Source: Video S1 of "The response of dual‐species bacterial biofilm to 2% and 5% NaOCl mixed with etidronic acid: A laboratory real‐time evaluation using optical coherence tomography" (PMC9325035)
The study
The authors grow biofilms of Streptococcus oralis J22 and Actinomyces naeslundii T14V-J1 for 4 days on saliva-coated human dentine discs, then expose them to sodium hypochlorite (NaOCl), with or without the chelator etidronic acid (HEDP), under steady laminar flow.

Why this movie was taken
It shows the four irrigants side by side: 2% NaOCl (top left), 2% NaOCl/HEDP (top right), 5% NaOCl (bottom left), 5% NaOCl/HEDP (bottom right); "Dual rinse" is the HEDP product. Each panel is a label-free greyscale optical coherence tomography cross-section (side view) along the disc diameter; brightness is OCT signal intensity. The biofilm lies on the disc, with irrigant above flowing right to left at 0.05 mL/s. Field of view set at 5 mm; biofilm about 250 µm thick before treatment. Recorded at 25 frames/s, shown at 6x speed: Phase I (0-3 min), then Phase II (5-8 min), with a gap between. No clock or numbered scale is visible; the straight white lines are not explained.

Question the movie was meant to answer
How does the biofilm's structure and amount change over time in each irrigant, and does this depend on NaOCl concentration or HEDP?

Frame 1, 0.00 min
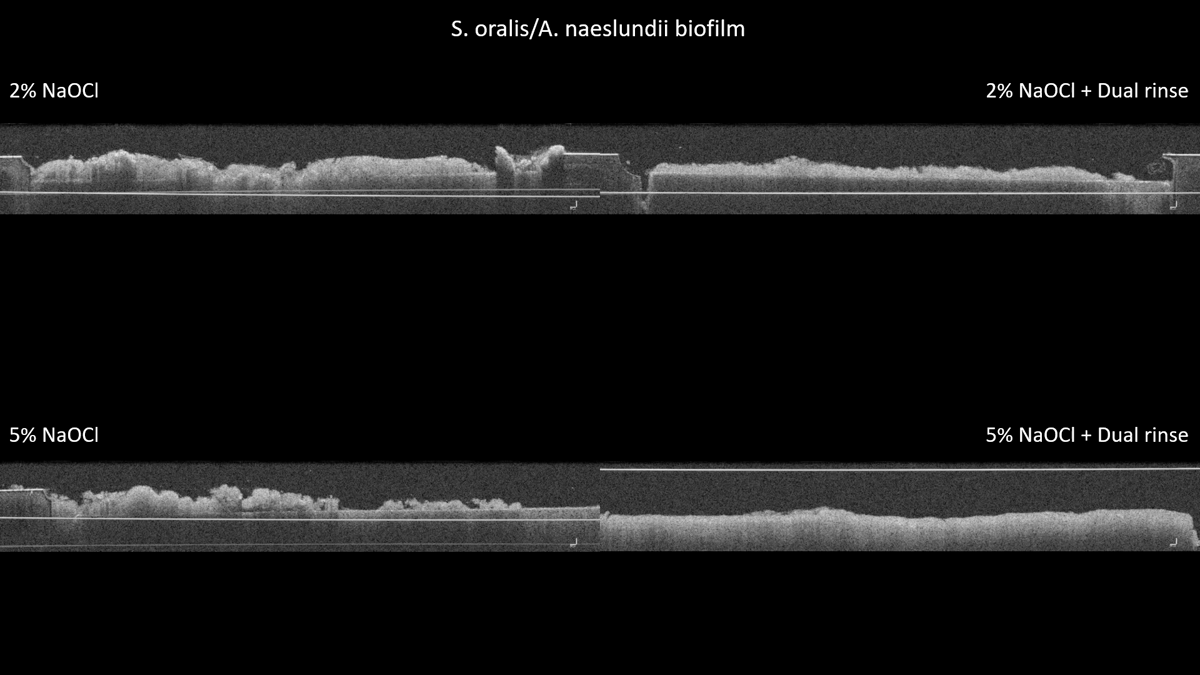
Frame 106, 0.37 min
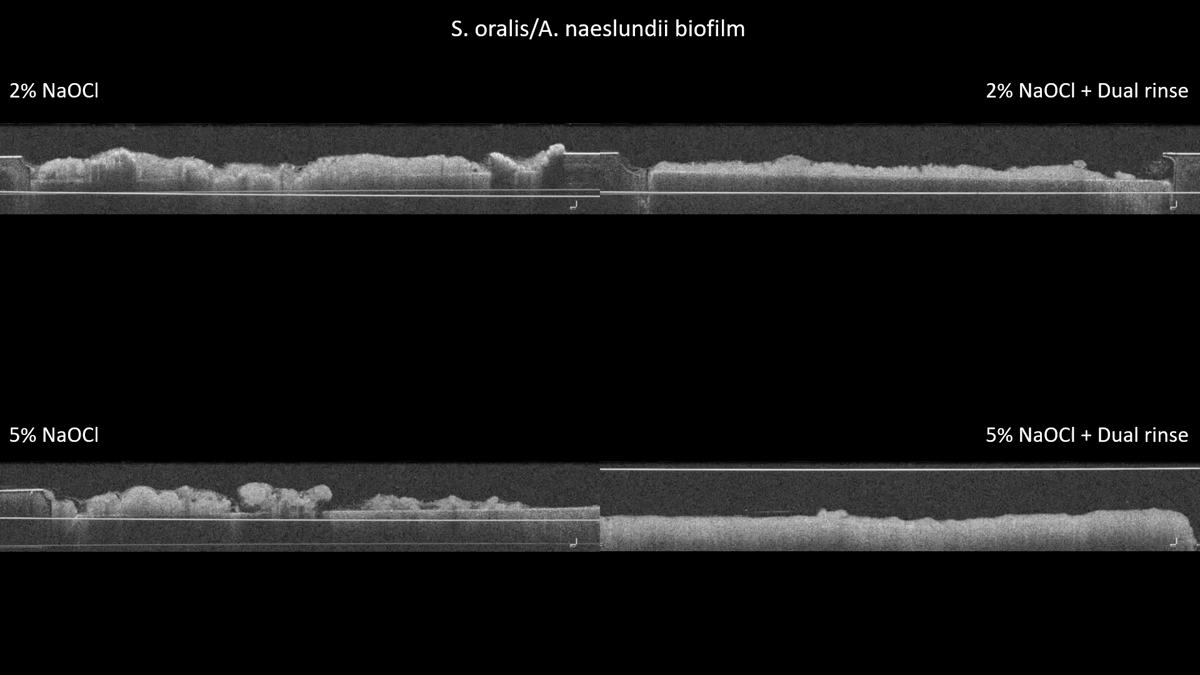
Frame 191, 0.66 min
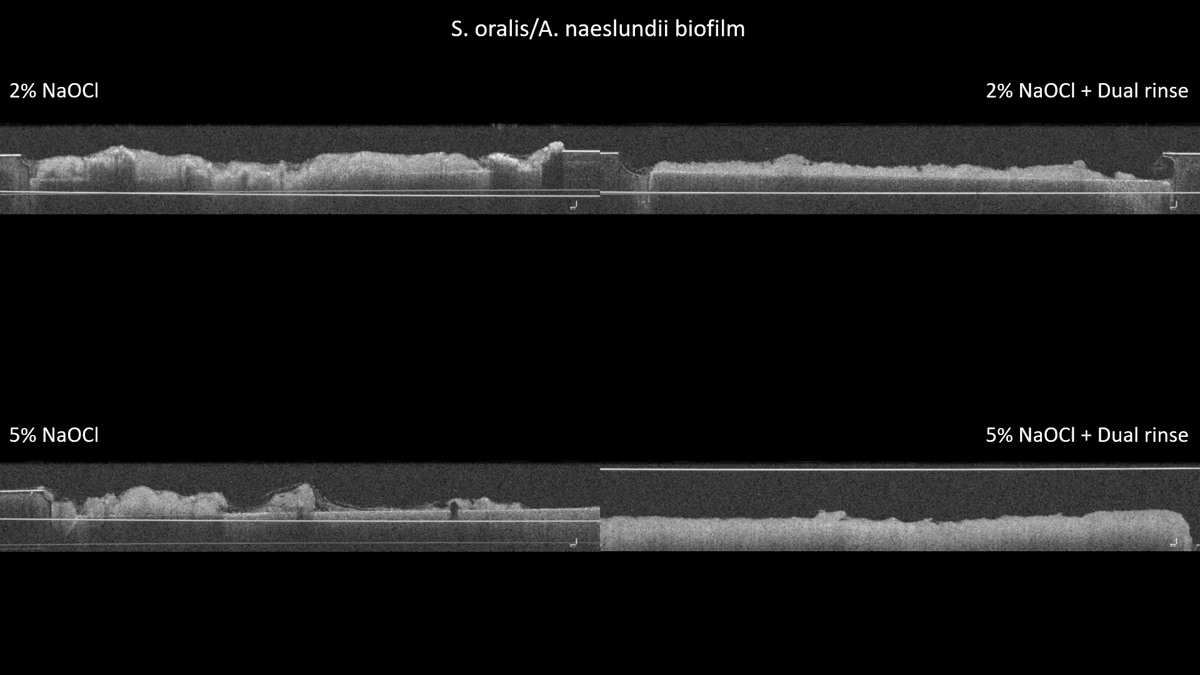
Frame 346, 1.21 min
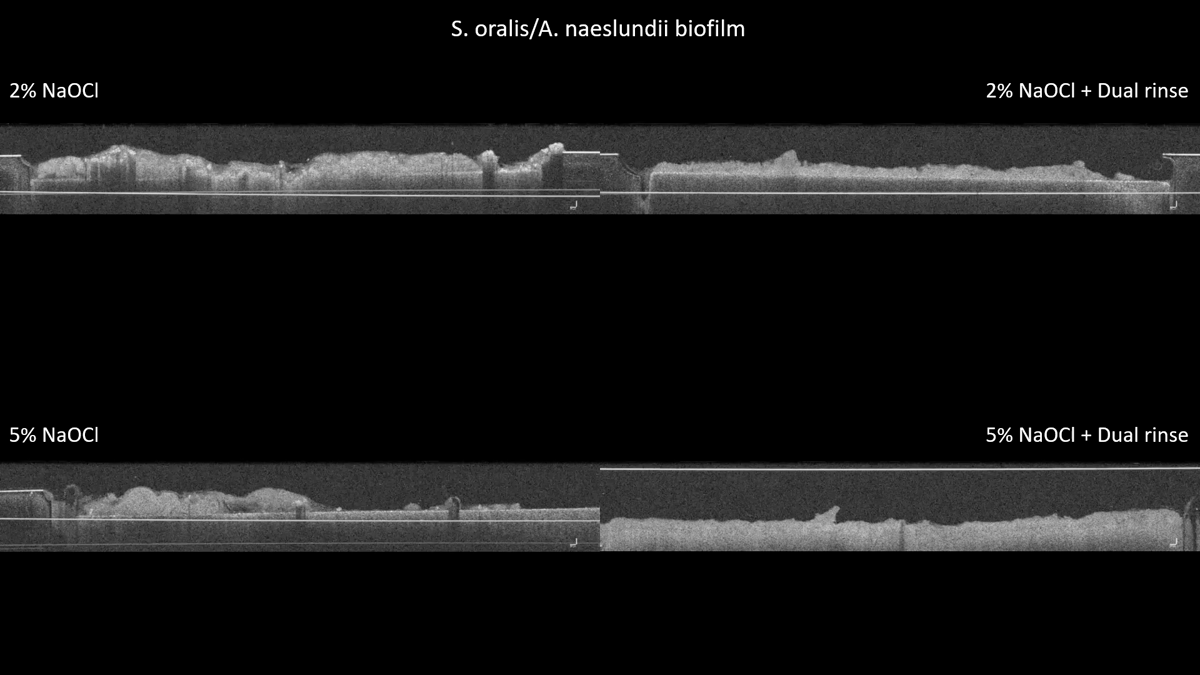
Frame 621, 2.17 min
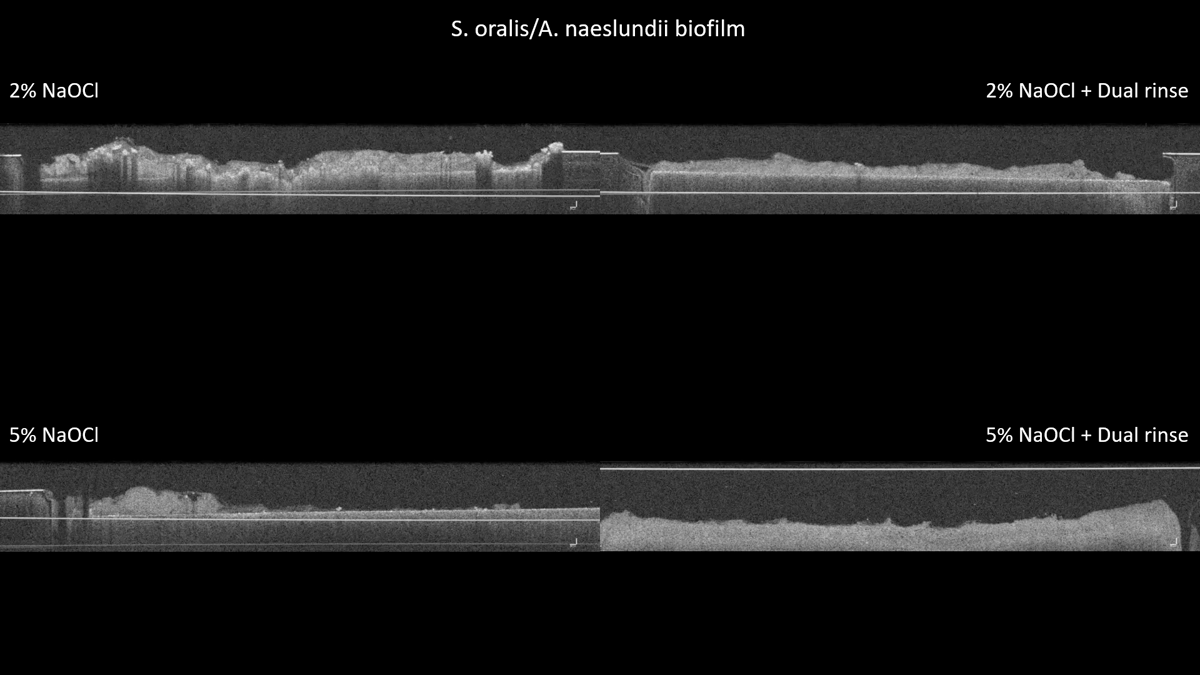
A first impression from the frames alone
A cluster rounds up and rises nearly vertically without an obvious bubble large enough to lift it. Seen: lobed clusters become rounded, lift together and one rises steeply although irrigant flows along the disc; the rising mass scatters fairly evenly. A dark void lies between the parts, but no large bright-rimmed bubble is clearly attached. Inference: many microbubbles inside the cluster could make it buoyant, swelling could push it off its base, or flow beneath its edge could lift it. Rounding before release suggests that internal change precedes anchor failure.

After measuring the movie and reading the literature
Bacterial clump lifts beside a growing bubble
In strong bleach, one clump of dental biofilm about a quarter of a millimetre wide peels off and moves nearly straight up; a gas bubble that the first reader overlooked grows beside it during the lift, so bubble-assisted removal, which the authors already describe, is the likeliest but untested cause.

Fresh hypochlorite reacts with biofilm and makes gas. The question was whether one lobe in the 5% NaOCl panel rises without a bubble to lift it. The cause cannot be settled: stopping the flow, suppressing gas or matching densities needs a new experiment, and this is one event. It is 1 of 11 regions of surface gain found in that panel in Phase I, and the only one to reach 32 px.

The rise is real. The lobe's top is flat until frame 81, then climbs to the image top by about frame 145; its underside rises about 30 px, roughly 250 um, by 157. The path is almost vertical, and a control lobe does not move. Before release the bright area grows 22% and becomes more compact, which fits some internal change but depends partly on the threshold.

The claim that no bubble is present fails. At frames 117, 121 and 125 a round dark core lies beside the lobe in the same mass. It grows from about 60 to 85 um, climbs, stretches a bright film and is gone at 129. The lobe's steepest clearly visible step, 113-121, coincides with it. A shadowed arch lies under the right-hand lobe, which also lifts and later sags.

The dark void under the lobe is different. It matches open irrigant, and the disc surface stays visible at an unchanged depth, so it is very probably liquid.

Several measurements count against simple bubble lift. The lobe starts up at 97-113, before the bubble is clear, and keeps rising after it has left. An undercut is present at its downstream edge by frame 85, as flow peeling would predict. No bubble is seen within the lobe. Bubbles elsewhere do not always go with a rise: 2 of 4 automatically found did, though that detector missed the main bubble.

Gas-assisted lift is still the best explanation, at about 65%. A bubble of this size could move a free lobe at about a millimetre per second, against 9-47 um/s seen, so tethers or yielding biofilm may set the pace (calculation). Small or out-of-plane bubbles would have to supply the early and late rise. A slightly light biofilm in dense hypochlorite, or flow under the edge, could do so instead.

The authors describe bubbles rising, gaining buoyancy and pushing chunks into the flow, and an earlier paper on the same biofilm describes bubbles carrying large pieces away. What is left is one measured example, not a new mechanism.

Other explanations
(1) Gas-free buoyancy in hypochlorite denser than the biofilm: about 12%, possibly a contributor. For: even, unshadowed lobe; liquid gap; rise goes on after the visible bubble is gone; only about 0.1% density contrast needed. Against: neighbouring lobes do not float off, though they may be better anchored. Densities were not measured. 
(2) Irrigant flow peeling an undercut edge: about 15%. For: the undercut opens at the downstream edge from frame 85 and widens before the main lift; strands point downstream. Against: almost no downstream drift. Local flow speed could not be measured. 
(3) Swelling off the base: below 5% as sole cause. For: +22% bright area before release. Against: bright area then stops growing while the underside rises about 18 px by 145, and a liquid gap separates lobe from disc. 
(4) Section effect: likely contributes to the shrinkage in place at 157-169; does not explain the continuous rise at 105-145. About 3% for the rise. 
(5) Registration or display artefact: rejected; control lobe, disc surface and background are stable.

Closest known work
Nearest: PMC7328853 (opened). Same biofilm species and fermenter, OCT under flow with 2, 5 and 10% NaOCl. It says bubbles at 10% lift the entire biofilm and carry large pieces upward, and that at 5% deeper bubbles raise the chance of pieces attaching to a moving bubble. Left as new: only a measured single lift in which the visible bubble sits beside the lobe, a liquid gap opens below, and rise begins before and continues after that bubble. Its movies were not viewed, so the same may be visible there. 
PMC9325035 (source, opened): same mechanism in general terms. 
PMC5460265 (opened): a long air bubble driven through a channel tears biofilm; no buoyant lift or reaction gas in the passages read. 
PMC7328852 (opened): static 2% NaOCl; no match for bubble or buoyancy. 
PMC7839520 (opened): no passage on bubbles lifting biofilm found. 
PMC3222309 (abstract opening only): benthic cyanobacteria become buoyant and detach as mats.

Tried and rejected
First crops missed the panel. The bubble-area threshold leaked into irrigant; line profiles were used. The detached-component search mostly picked static biofilm and is not a count. The 2% crop cut off the biofilm top. No drifting particles could be tracked at every fourth frame, so local flow is unknown. The dark-core detector failed its positive control at frames 117-125 and is not used for a rate; the height-gain scan did recover the known lift. Disc position in the open strip x 262-275 jumped to row 505 at frames 161 and 169, probably biofilm creeping into that strip; it was not used. The stated 6x speed and phase lengths disagree with the frame count, so speeds are ranges. Searches 15, 16, 20, 21, 31, 32 and 37 gave nothing closer than PMC7328853.

